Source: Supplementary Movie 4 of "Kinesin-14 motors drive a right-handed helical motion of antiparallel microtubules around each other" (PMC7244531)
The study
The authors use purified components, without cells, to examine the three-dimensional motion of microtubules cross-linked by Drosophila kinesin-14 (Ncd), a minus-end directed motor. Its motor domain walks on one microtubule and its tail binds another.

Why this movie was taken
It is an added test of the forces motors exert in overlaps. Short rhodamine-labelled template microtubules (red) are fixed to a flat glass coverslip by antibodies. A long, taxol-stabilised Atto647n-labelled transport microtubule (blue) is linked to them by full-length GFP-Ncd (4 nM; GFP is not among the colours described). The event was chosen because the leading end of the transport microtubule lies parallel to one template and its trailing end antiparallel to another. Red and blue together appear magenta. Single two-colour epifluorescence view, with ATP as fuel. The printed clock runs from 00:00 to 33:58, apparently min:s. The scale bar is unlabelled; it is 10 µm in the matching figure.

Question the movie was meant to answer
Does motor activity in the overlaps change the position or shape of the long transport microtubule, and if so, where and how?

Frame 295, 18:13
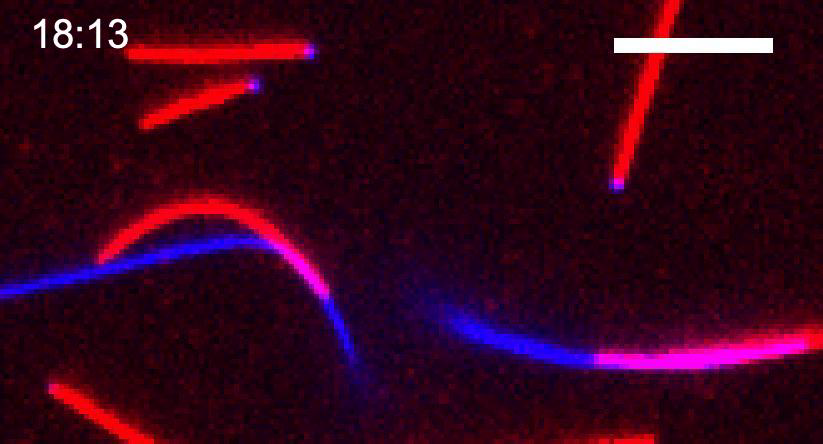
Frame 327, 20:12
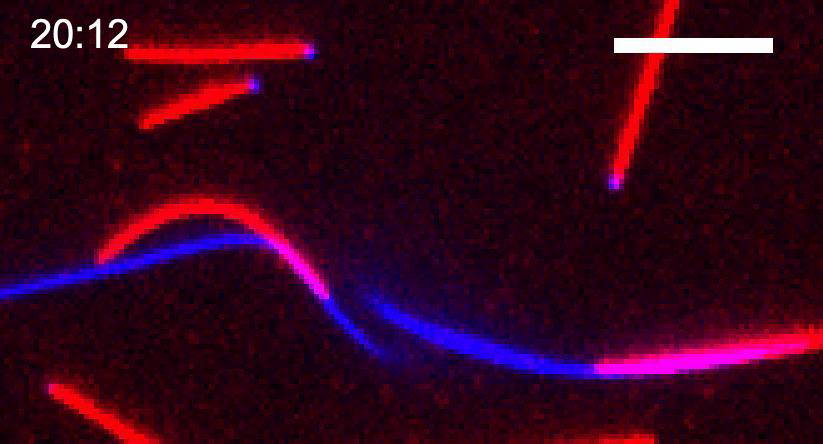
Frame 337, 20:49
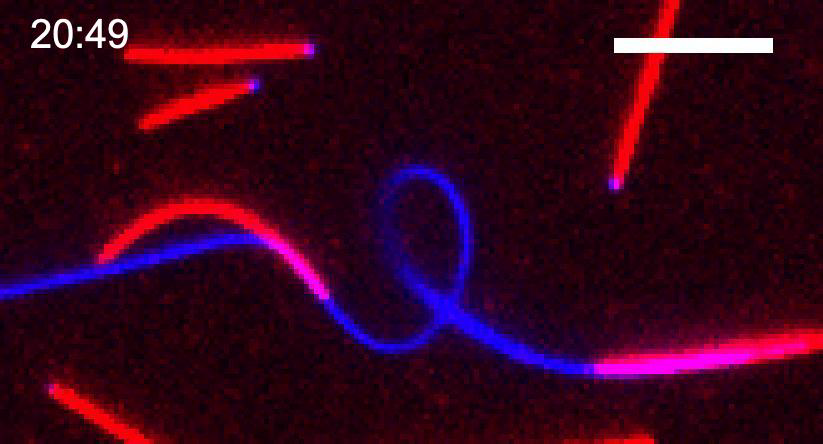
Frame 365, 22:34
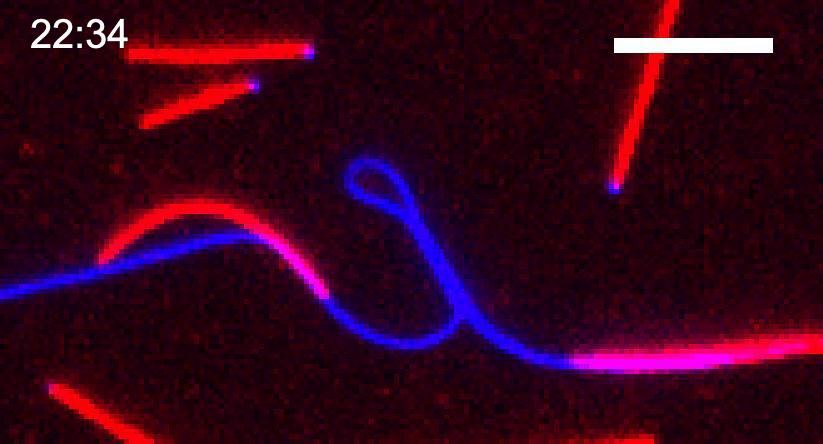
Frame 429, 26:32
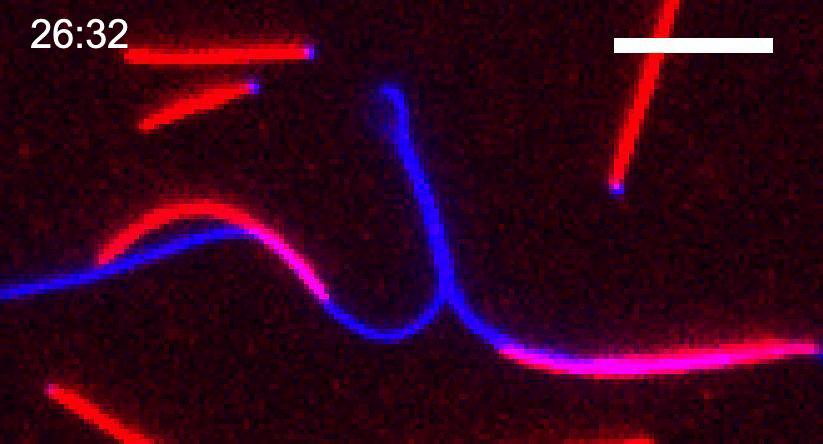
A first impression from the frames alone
A broad open loop converts to a closed hairpin in about one to two minutes, as a twisted rod passing a coiling threshold would. Seen: one smooth full turn about 5-6 µm wide at 20:49 tilts, narrows to a line by about 21:42, and reappears as a roughly 7 µm stem with an end loop about 3 µm across. The feed rate does not change over this interval. A steadily fed untwisted loop should keep growing and becoming less curved, so a spontaneous move to tighter curvature needs another energy source. Stored axial twist from off-axis motor stepping (the legend's reading) or adhesion between limbs could supply it. The transition itself is the sharpest evidence for an added drive, but its middle is hidden by tilt and defocus.

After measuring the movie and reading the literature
A microtubule loop winds into a tight coil
In one filmed event, a wide loop in a motor-driven microtubule closes into a narrow coiled hairpin within about two minutes, which the authors already report; measured here, the step takes as long as each of the six turns that follow, so a sudden snap is not shown.

The tests that would settle the cause (3D imaging, a motor without off-axis stepping, a passive cross-linker) could not be run, and everything measured here is one event in one movie.

A long microtubule is held at its left on one template and pushed in from its right by Ncd on another. The first reader saw its slack part change from a broad loop to a narrow hairpin within one to two minutes, and suggested a twisted rod passing a coiling threshold.

The change is real. At frames 329-335 the loop is flat and sharp, 7.9 by 5.4 µm. It tilts, is edge-on at frames 350-353, and reopens by frame 358 as a small end loop on a 6.4 µm stem. The stem stays to the end, so focus is not the cause. The trailing edge advances at about 20 nm/s up to frame 345; across the transition the feed is measured too noisily to call it constant. The red end in the right overlap also starts moving left at about frame 345.

The end loop then turns face-on again and again: eight views, seven intervals, 110 ± 11 s. The first interval, the supposed transition, is 113 s. The sharp flank passes from left to right clearly at five of seven returns; two are unclear. So the step looks like the first beat of a steady winding. An elastic collapse within that beat is not excluded, because loop area drops about eightfold behind the tilt.

The feed per turn, about 2.2 µm, is near the 0.5-2 µm pitch of Ncd rotation. Crossing order and turning sense imply a right-handed coil, as the motor's rotation predicts; this is inference from blur and the stated viewing direction.

Two measurements speak against a simple motor clock. About 20 µm was fed in the first 20 minutes, enough for about ten turns, yet only one crossing existed at frame 331. And the turning is about five times slower than free rotation. Ncd acting between the limbs, as motor or glue, would help explain both the late start and the tight loop; pushing at 1 pN falls roughly eightfold short of the estimated bending energy. This is untested.

The source paper already reports the finding. Fig. 5b shows this event at one, two and eight turns with the torque explanation, and event C of Supplementary Fig. 5 repeats the step, one of three additional events. Movies 1-3 hold no doubly attached filament. What is added is the period, the turning direction and the moving red end: modest detail on a known result.

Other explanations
Percentages overlap because mechanisms can act together.
1. Passive zippering of the limbs by Ncd cross-links, no torque: about 8% alone. For: hole area falls 3.5, 1.8, 1.1 µm² then stays near 1.1-1.5 before 0.7-0.8, partly as a racquet head of fixed size would. Against: does not predict regular turning in one sense.
2. Motor rotation sets the turning, limb cross-linking supplies much of the tightening: about 30%. Estimate (inference): with stiffness about 8e-24 N m² from 1.1 pN at 8.3 µm (PMC5992172), closing the loop costs about 1.7e-17 J; 1 pN of feed over 2.2 µm gives about 2e-18 J. Torque alone would need about 2,700 pN nm, high for sub-pN teams.
3. Ncd between the limbs actively winds them: about 20%. For: regular turning is seen only after the filament crosses itself, and antiparallel limbs should wind right-handed. Against: the first interval, before a long stem existed, is no longer than later ones.
4. The right overlap partly let go and pushed the loop shut: about 5% as sole cause. For: red end starts moving at about frame 345. Against: tilting began by frame 337; the period is unchanged afterwards.
5. Pure compression: under 5%; gives no repeated one-way turning.
6. Projection or focus artefact: under 3%; the stem stays to the end.

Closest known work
PMC7244531 (opened; source, nearest): same event, same torque explanation. Left as new: the turn period, one-way turning (5 of 7 returns), the moving red end, all from one event.
PMC10987665 (opened): kinesin-5 KIF11 helical motion in a similar 3D assay; no looping or coiling of a held filament in passages read.
PMC5992172 (opened): full-length Ncd buckles microtubules at sub-pN to 1.1 pN; no coils in passages read.
PMC4569553 (abstract only): microtubule rotation by FLIC, no coiling.
PMC6120957 (abstract only): twisted spindle bundles in cells.
The source says similar deformations were seen in gliding assays with dynein and myosin (its refs 27, 28); not opened.

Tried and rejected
Brightness-based length of the free part: rejected, blue is saturated. First contour traces had spurs and were discarded, redone in a check. Hole area misses the wide loop once one side blurs, so frames 336-356 have none. The flank-sharpness score reads slightly negative (about -0.1 µm) at frames 337-348, opposite to the later pattern; its 40-px window is smaller than the wide loop, and side intensities in a check (right 220-240, left 60-120 at frames 340-345) show the right side sharper, so I did not use the score there. I first took the right-limb strand as upper at the crossing; a check showed the reverse. My earlier 'seven of seven' for one-way turning is cut to five clear of seven.

